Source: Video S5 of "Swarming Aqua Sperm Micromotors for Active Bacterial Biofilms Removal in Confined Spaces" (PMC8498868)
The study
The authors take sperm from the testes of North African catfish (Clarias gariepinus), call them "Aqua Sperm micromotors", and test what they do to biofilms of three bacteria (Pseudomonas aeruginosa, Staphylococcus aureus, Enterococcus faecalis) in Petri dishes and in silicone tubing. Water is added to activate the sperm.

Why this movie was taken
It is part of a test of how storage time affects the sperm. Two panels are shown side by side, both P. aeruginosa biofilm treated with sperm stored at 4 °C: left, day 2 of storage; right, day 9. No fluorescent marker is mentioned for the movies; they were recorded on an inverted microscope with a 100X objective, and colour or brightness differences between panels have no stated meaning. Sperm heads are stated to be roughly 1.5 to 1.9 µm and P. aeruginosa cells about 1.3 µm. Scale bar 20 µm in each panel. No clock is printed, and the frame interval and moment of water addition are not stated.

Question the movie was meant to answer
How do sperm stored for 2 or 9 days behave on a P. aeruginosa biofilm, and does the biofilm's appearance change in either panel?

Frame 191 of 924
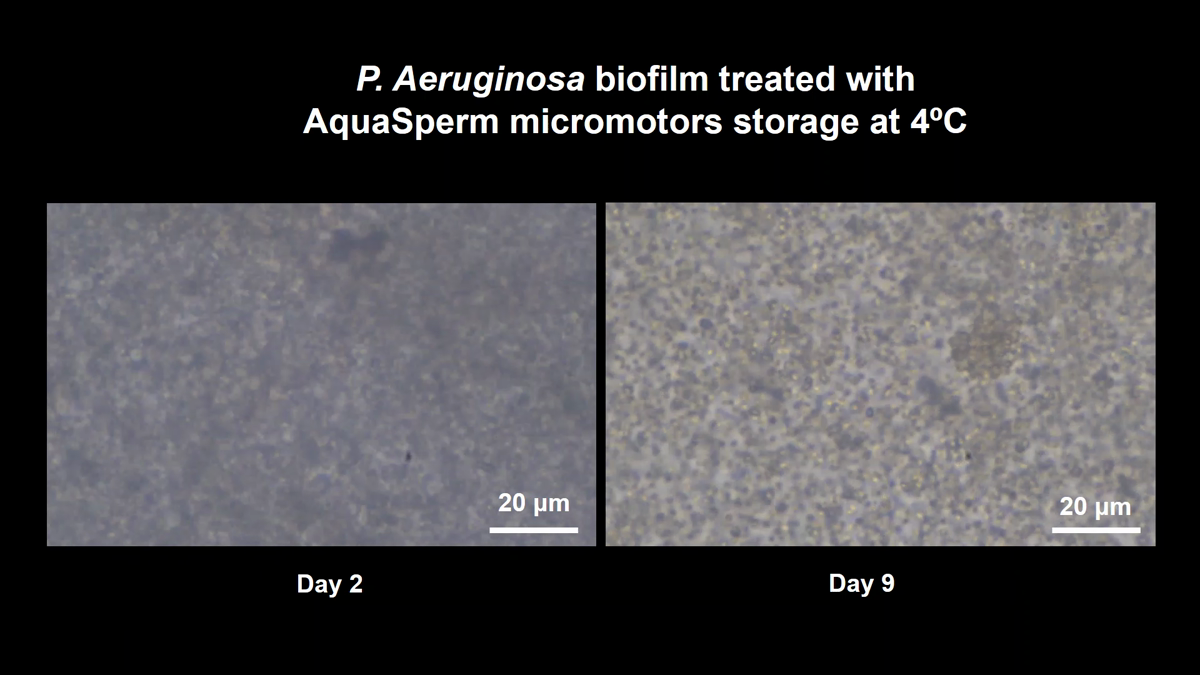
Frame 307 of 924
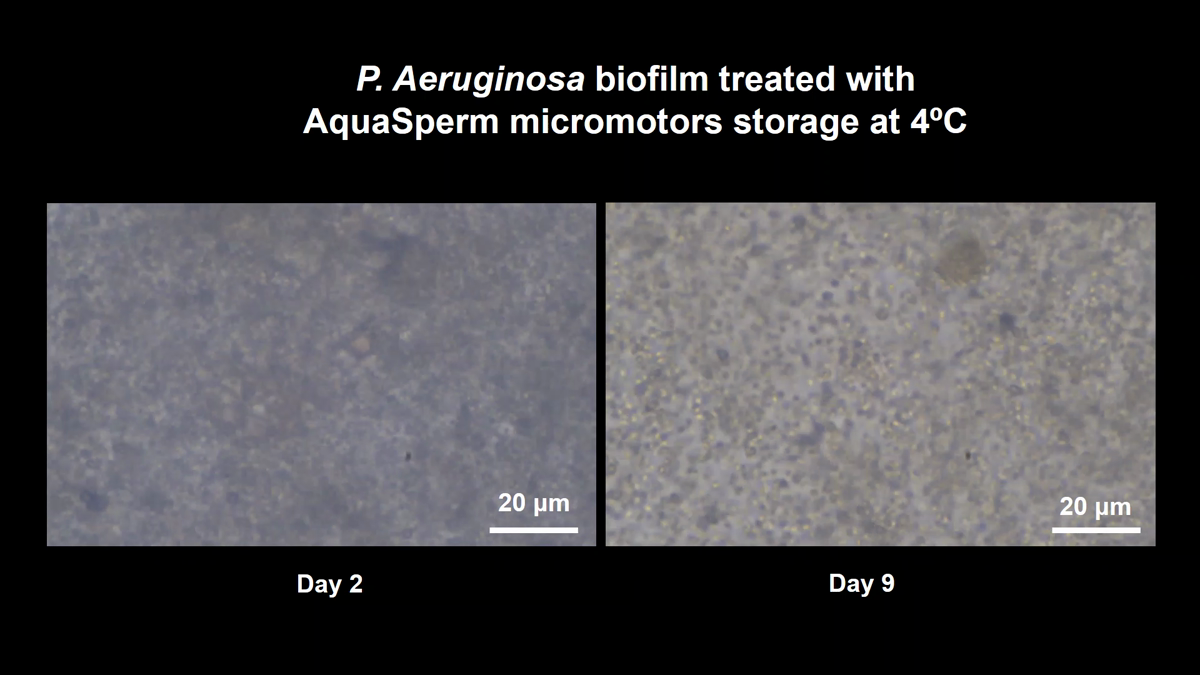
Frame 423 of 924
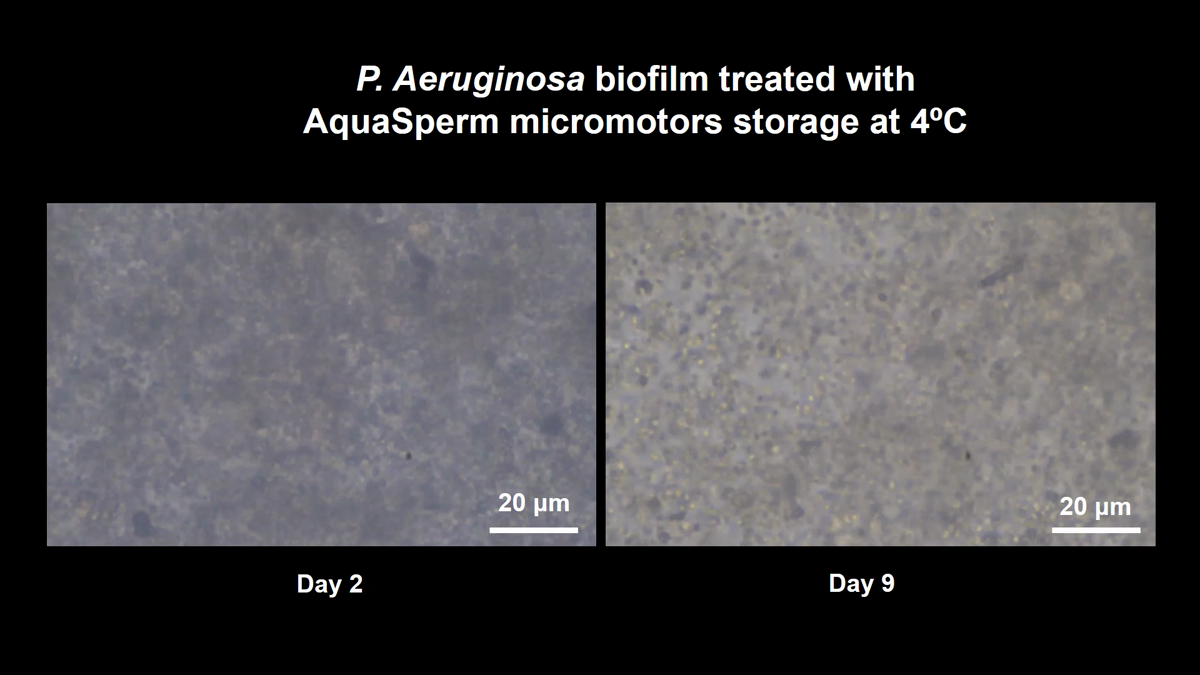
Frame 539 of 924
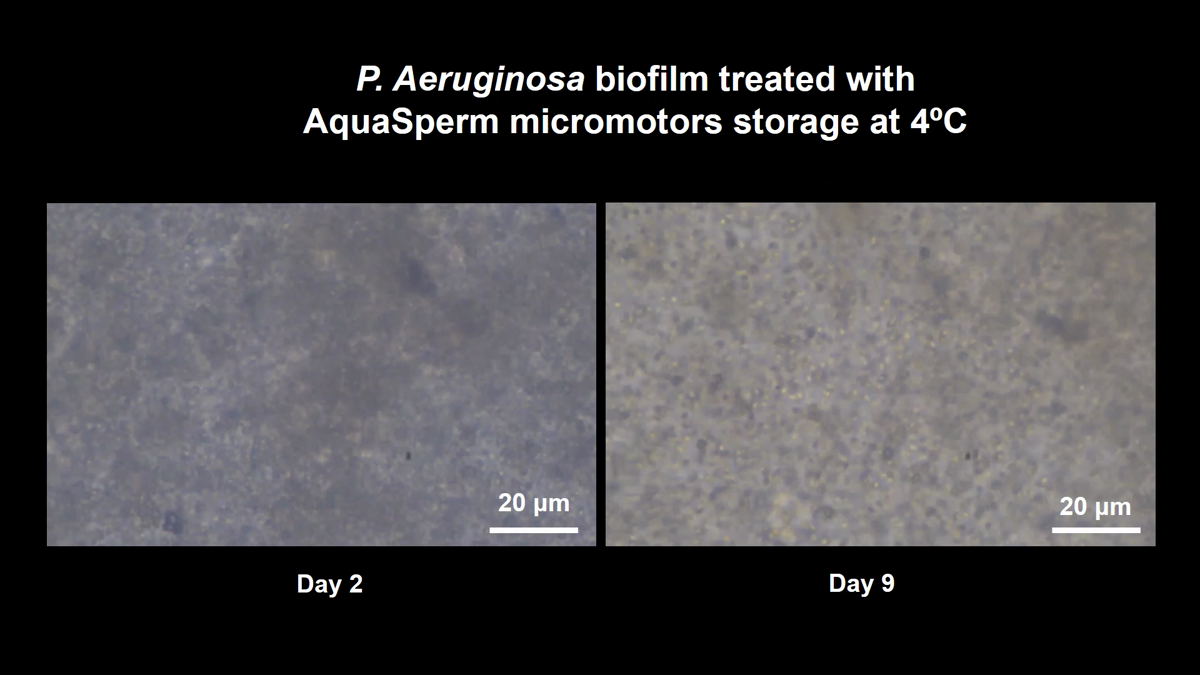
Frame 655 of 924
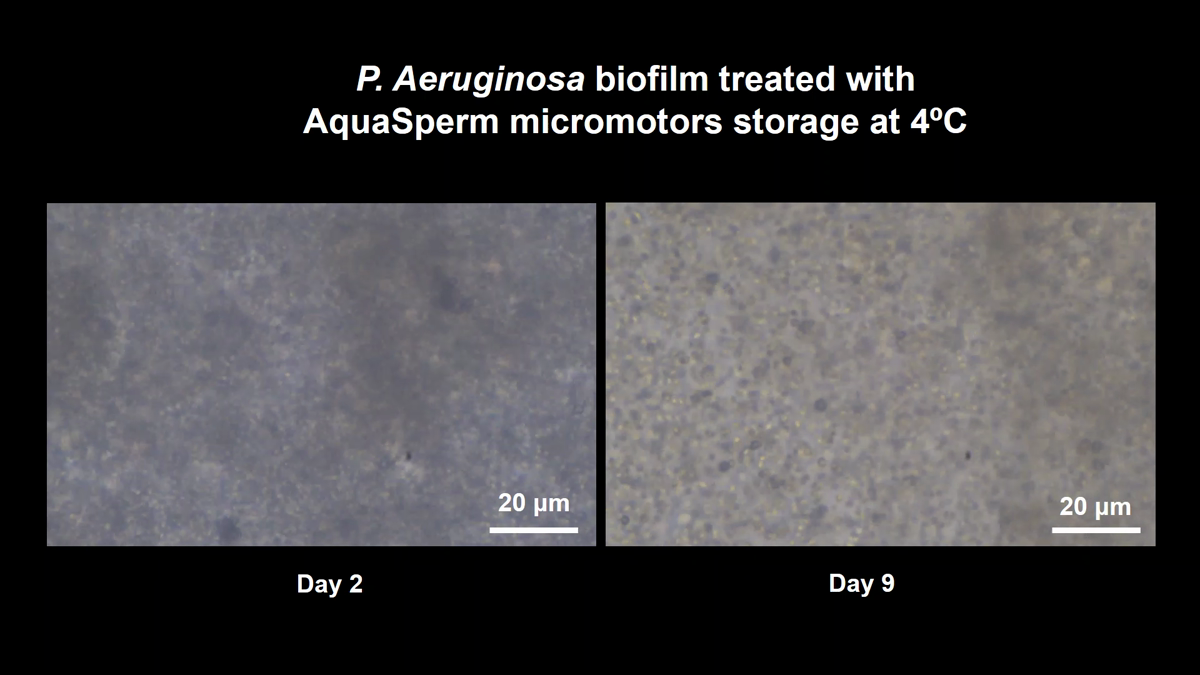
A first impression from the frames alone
Fast, unordered small-cell motion fades gradually at both storage ages. Seen (from the notes): the day 9 bodies cannot be matched two frames apart around frames 307-539. About half the pattern survives by frame 887, and one-way drift then dominates. Day 2 grain slows too. Established: freshwater fish sperm swim on a limited ATP store after hypo-osmotic activation, whereas Brownian motion should not fade. Inference: many sperm, including some stored for nine days, were motile and ran down. Bacteria losing oxygen, settling of flow after handling, or slow defocus could contribute.

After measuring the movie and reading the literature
Stored catfish sperm slow down during the movie
In one clip each of catfish sperm stored two or nine days on a bacterial film, fast disordered motion of small bodies fades over the clip, most likely because the sperm run down, although no dead-sperm or bacteria-only movie exists to prove it.

The test that would settle the cause, dead sperm or bacteria alone filmed the same way, is not among the paper's movies. The fade is therefore seen, and its cause inferred.

Fish sperm released into fresh water swim hard for tens of seconds and then stop. The first reader saw disordered motion of small bodies fading in both storage panels. I measured how much of the pattern survives two frames at a fixed spatial scale, and removed local flow separately.

The fade is real in both clips, one per storage age. After flow removal, survival rises from its lowest window to frame 870 in 24 of 24 patches at day 9 (median 0.27 to 0.75) and 24 of 24 at day 2 (0.23 to 0.67). Distant frames give zero, and blur or added noise shifts values by 0.05 at most. Two corrections apply. Day 9 does not fade from frame 191: survival falls first, stays low until about 540, then recovers. And day 9 drift does not strengthen; it is exposed as random motion subsides.

Sperm run-down is the likeliest cause, about 75%. Sperm in water without added bacteria show the same fade in 49 of 50 patches. Brownian motion is too slow for the mid-movie values if the file plays at 30 frames per second, which is inferred. An undisturbed S. aureus layer stays coherent before onset, so noise is not responsible.

Several results go against a simple reading. The S. aureus movie shows no fade (24 of 45 patches), and fresh P. aeruginosa only a weak one (44 of 45, 0.10 to 0.33); E. faecalis fades clearly (45 of 45). Flow falls together with the fade in day 2 and in three other movies; only day 9 separates them, and even there faster-flowing patches are less coherent mid-movie (rho -0.72). Dependence on scale and time identifies neither swimming nor diffusion, and motion has not stopped by the end. Day 2 bodies are not resolved, so bacteria or stirred material may contribute. ATP depletion is untested.

The paper already says fresh sperm slow to a stop after 30 s and that sperm in this movie still moved after nine days. Figures 2, 4, 5 and 6 and the supplement do not show the storage experiment. Rapid post-activation decline is known in pike. What is left is that the fade also appears in these two clips of stored sperm on a biofilm. The two ages cannot be ranked. It is an ordinary result, correctly seen.

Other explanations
1. Decaying mixing and small eddies after water is added. For: flow falls with the fade in day 2 and in Videos 1, 2 and 4; day 9 rho -0.72 mid-movie. Against: day 9 flow has no trend yet 24/24 patches rise after flow removal. The eddies may themselves be stirred by sperm. 14%, mainly for day 2.
2. Bacteria slowing as oxygen falls. For: P. aeruginosa can swim (established), and day 2 grain is unresolved. Against: the same fade in sperm in water without added bacteria. No bacteria-only movie. 6%.
3. Focus, contrast, compression or slow settling into the focal plane. Against: blur and noise move f by at most 0.05. Settling is not excluded by that test. 4%.
4. Unchanged Brownian motion. Against: too fast mid-movie and changing with time. 1%.

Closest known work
PMC8498868 (source, opened): nearest. Same animal and setup; reports run-down of fresh sperm in water and movement after 9 days. Left as new: only that motion also fades within the clip of two- and nine-day sperm on a biofilm, one clip each.
PMC13089564 (pike, passages read): sperm velocity falls rapidly over 10-45 s after activation, ascribed to ATP depletion and membrane permeability; tracked cells, no storage test or biofilm.
PMC11208518 (medaka, passages read): motility duration and storage; medaka sperm last much longer, about 60 s cited for zebrafish.
PMC6457493 (bull semen by differential dynamic microscopy, passages read): similar measure; warns that swimmers enhance the motion of non-swimmers.
PMC11611934 (sterlet storage, passages read): motility scored 15 s after activation at each storage time.
Searches for African catfish time courses found none in open text; subscription journals could not be searched.

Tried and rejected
Whole-panel day 2 correlation: black border inside the region. Raw frame difference as a motion index: mixes contrast with motion. Ballistic versus diffusive scaling: inconclusive with every second frame. Best-shift correlation per frame pair in small patches: chance floor about 0.24 at 2.6 um. Ranking the two storage ages: different focus, light and unknown activation times. Tube movie: static scene dominates.

